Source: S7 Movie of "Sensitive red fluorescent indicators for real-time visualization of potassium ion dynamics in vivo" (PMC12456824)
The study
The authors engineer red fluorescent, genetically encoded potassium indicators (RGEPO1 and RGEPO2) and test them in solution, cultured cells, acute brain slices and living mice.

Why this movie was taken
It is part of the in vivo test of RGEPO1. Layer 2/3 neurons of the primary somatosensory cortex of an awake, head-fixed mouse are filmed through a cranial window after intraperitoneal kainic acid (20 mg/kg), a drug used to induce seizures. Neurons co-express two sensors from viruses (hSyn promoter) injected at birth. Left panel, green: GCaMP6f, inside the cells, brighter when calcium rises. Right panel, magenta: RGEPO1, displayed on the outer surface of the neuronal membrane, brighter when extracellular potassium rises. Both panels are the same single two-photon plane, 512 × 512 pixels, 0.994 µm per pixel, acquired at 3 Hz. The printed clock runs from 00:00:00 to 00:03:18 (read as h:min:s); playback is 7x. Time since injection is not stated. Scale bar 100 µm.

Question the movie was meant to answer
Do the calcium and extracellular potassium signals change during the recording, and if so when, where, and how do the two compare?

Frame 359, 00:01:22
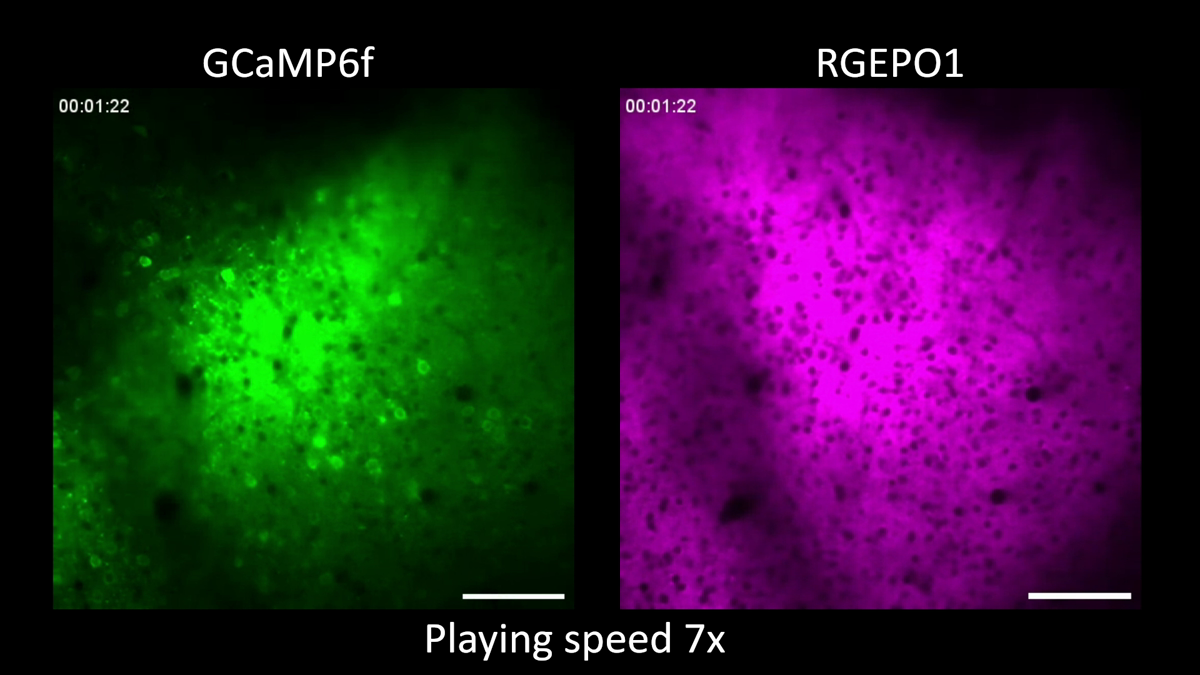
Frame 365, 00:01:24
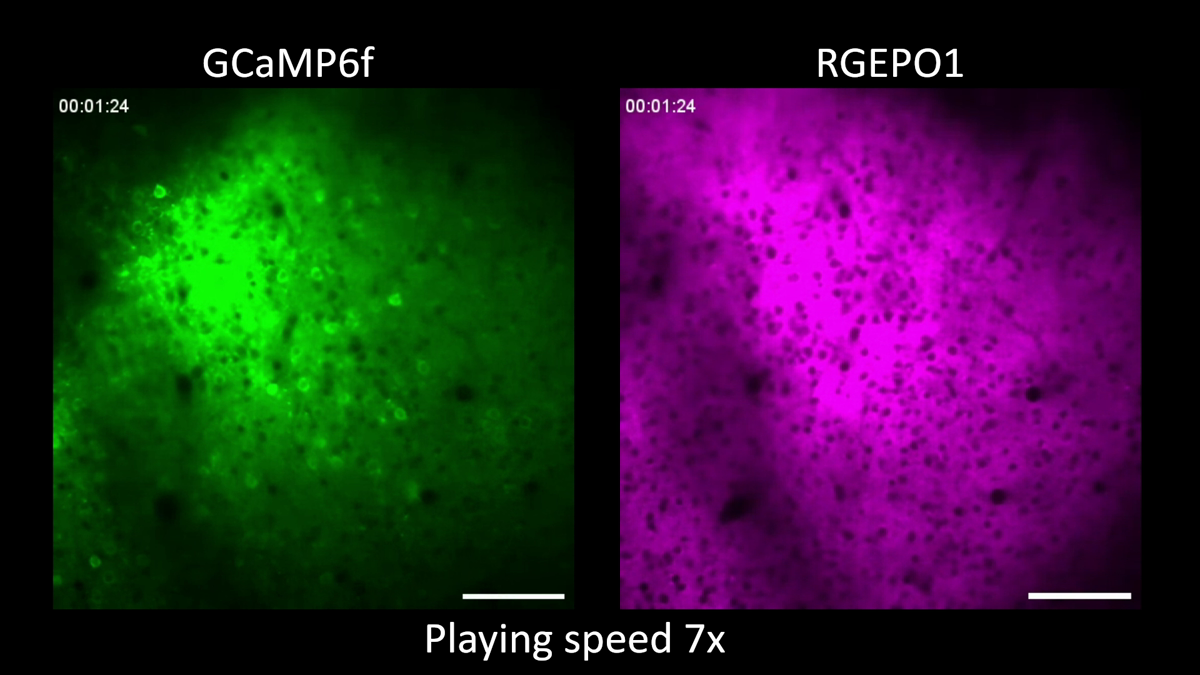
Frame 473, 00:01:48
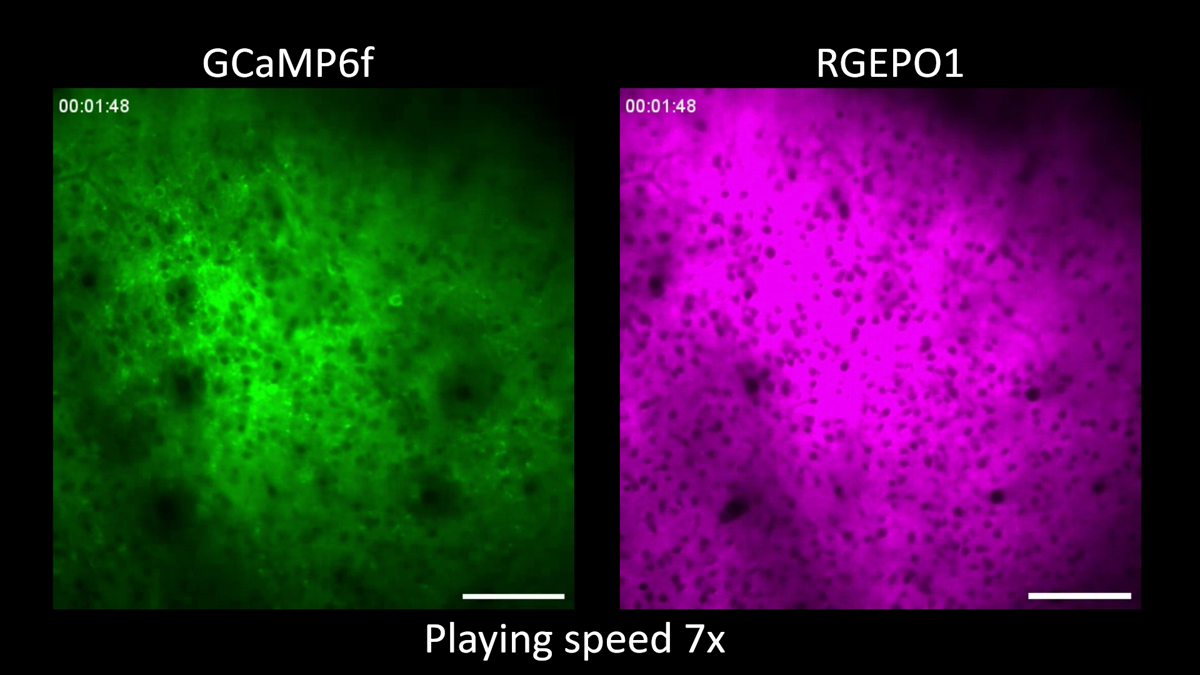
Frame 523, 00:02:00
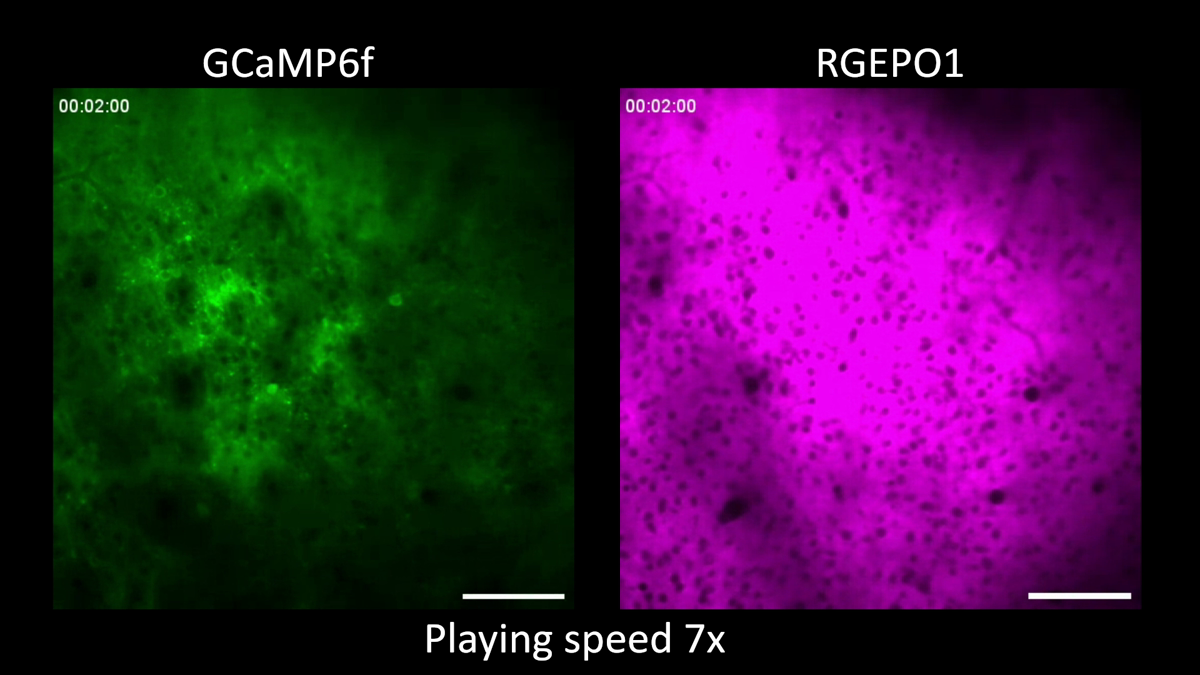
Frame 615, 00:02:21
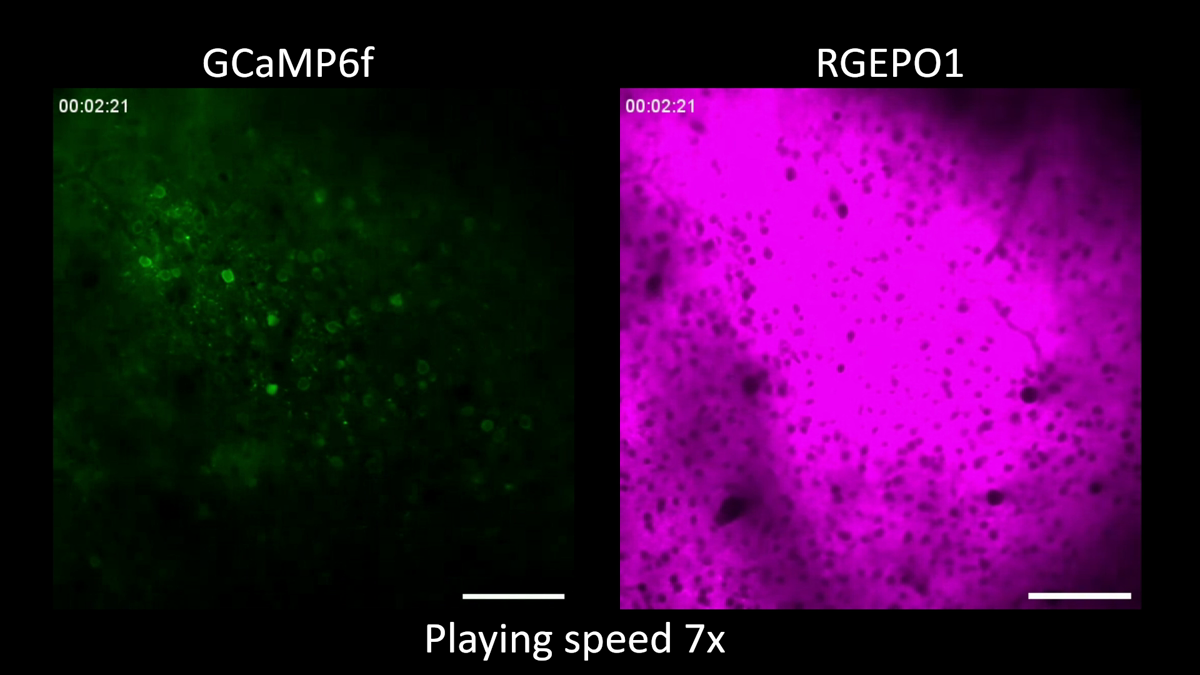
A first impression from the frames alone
Second-phase calcium clears in sleeves around vessels and survives longest in islands between them. Seen: from about 1:41 the dark zones around several vessel shadows widen well beyond the vessel in GCaMP6f, without matching halos in RGEPO1. By 1:53-2:04 the remaining calcium forms islands and arcs lying between these zones. Note 13 shows the vessels were narrowed, so wider lumina do not explain it. Inference: recovery may follow oxygen supply, with neuropil beside a vessel restoring its pumps first and poorly supplied tissue between vessels staying loaded. Earlier work on spreading depression described tissue far from vessels becoming hypoxic, so a vessel-shaped calcium map would fit. Swollen astrocyte endfeet, which lack the sensor, are another explanation.

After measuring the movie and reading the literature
Tissue beside some vessels skips second calcium rise
In one mouse, after a seizure-linked calcium wave crossed the cortex, tissue within about 30 micrometres of the centre of four of seven measured vessels took much less part in a second calcium rise about 25 seconds later, while the potassium signal there rose about as much as elsewhere; the cause was not tested.

The cause is untested: no oxygen probe, plasma dye or vessel label exists here, and there is one mouse.

After kainic acid, a calcium wave sweeps this field at about 80-85 s, the spreading depolarisation in the authors' reading. GCaMP6f falls, then rises to a second peak near 100-110 s, with dark cell bodies against bright neuropil. The first reader saw dark sleeves around vessels and proposed that calcium clears there first.

The sleeves are real at 4 of 7 vessels. With vessels chosen in red and drift removed, the second rise 14-26 um from V1-V4 is 0.68-0.85 of that further out; random sites span 0.90-1.12. It is graded and follows a side branch of V1, and remains in neuropil-only pixels. V5 is not significant; V6 and V7 have none. Measured against the first wave instead of the dip at 90 s, only V1 and V2 stand out clearly, V4 is borderline and V3 normal.

The reading needs changing. Beside V1 signal goes up 1.05-fold while surroundings go up 1.37-fold: a rise that mostly fails, not an early clearance. Half-decay time is unrelated to vessel distance over the seven vessels. V1 and V2 sleeves fade by 122-126 s as surroundings fall to meet them. V6, and partly V3, do fall early, so local exceptions exist. The late islands are visible, but their persistence is not explained by distance from the vessels I could identify.

The first wave in the V1, V2 and V4 sleeves was near normal, so sensor and neurons are present. RGEPO1 rises about as much inside as outside, arguing against swollen endfeet, defocus or a simple shadow. V1 narrows from 18.3 to 13.8 um; V7 does not narrow and has no sleeve. Narrowing tracks sleeve depth (n=7, rho -0.79, p=0.036, post hoc), but V4 fits poorly and S8 gives no significant relation (n=6, p=0.32). I infer, at about 0.45, that oxygen near constricting arterioles spares tissue from a supply-limited calcium load. Another diffusible signal, or blood optics, could look the same.

In S8 there is no second rise; 1 of 6 vessels shows a comparable deficit. S31A plots a two-humped trace without comment; Fig 7C shows no clear second hump. I found no vessel analysis in the paper. The nearest paper opened, PMC8037646, shows the arteriolar constriction but not the neuronal calcium sleeve. Searches found no report of it; older hypoxia work recalled from memory could not be checked. The decisive test needs an oxygen probe, vessel labels and altered inspired oxygen.

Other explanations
1. Oxygen-ordered recovery, as first written. Against: half-decay and fractional loss unrelated to distance over 7 vessels. For: V6, and partly V3, fall early. Capillaries and unseen vessels were not in the test. About 0.07.
2. Swollen endfeet displacing labelled neuropil. For: endfoot swelling in spreading depression is documented (PMC6594042). Against: sleeve extends roughly 20-25 um beyond the wall, and RGEPO1 on neuronal membranes does not fall there. About 0.08.
3. Optics: haemoglobin absorbs green more than red (established knowledge). Against: lumina narrow, the first wave is not shaded at V1, V2, V4, contrast comes and goes within about 30 s. A blood-oxygenation change or overlying pial vessel is not excluded. About 0.12.
4. Another vessel-linked cause: NO, prostanoids, K+ or glutamate clearance, pH, astrocytes. Would also be graded; nothing here separates it from oxygen. About 0.23.
5. Drift, clipping, compression. Against: registered; V1/V2 rings far below clipping; sleeves persist over tens of frames despite visible block edges. About 0.05.

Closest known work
Nearest opened: PMC8037646. Spreading depolarisation in mouse cortex constricts penetrating arterioles to 75% of baseline, with a glial calcium wave. Same constriction as V1 (about 75%); it measures glia, and I found no map of neuronal calcium against vessel distance. Left as new: the reduced second neuronal calcium rise in sleeves around 4 of 7 vessels, without an RGEPO1 deficit.
PMC7566700 (opened): seizures in awake mice constrict penetrating arterioles, mirroring postictal hypoxia; no neuropil sleeve in passages read.
PMC6594042 (opened): endfoot swelling and constriction with a neuronal calcium wave in awake CSD; basis of rival 2.
PMC10809036 (opened): two-photon terminal spreading waves after PTZ seizures; no vessel analysis found.
PMC8044138 (abstract): seizures, including systemic kainic acid, culminate in spreading depression. PMC4549327 (abstract): pO2 near arterioles during 4-AP seizures.
Recalled, not found by the searches: Takano 2007 (hypoxia far from vessels in spreading depression), Kasischke 2011 (NADH oxygen boundaries). Leads only; if as recalled, the oxygen geometry is known and only this calcium readout would be new.

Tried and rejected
Half-decay time and fractional loss against distance: null over 7 vessels, while the same test detects the missing rise. Lumen widening: they narrow. Matching RGEPO1 halo: none. Baseline diameter as predictor: rho -0.43, p=0.34. Narrowing vs sleeve in S8: not significant. Two sites added from the green image: X8 0.914 and X9 1.03, inside the control range (0.895-1.118), not counted; X9 falls early (119/105 s 0.749, half-decay -3.2 s). First-wave reference: removes V3 and weakens V4. Limits: 8-bit compressed display, one mouse, vessel class unlabelled, red clipped in the patch centre.

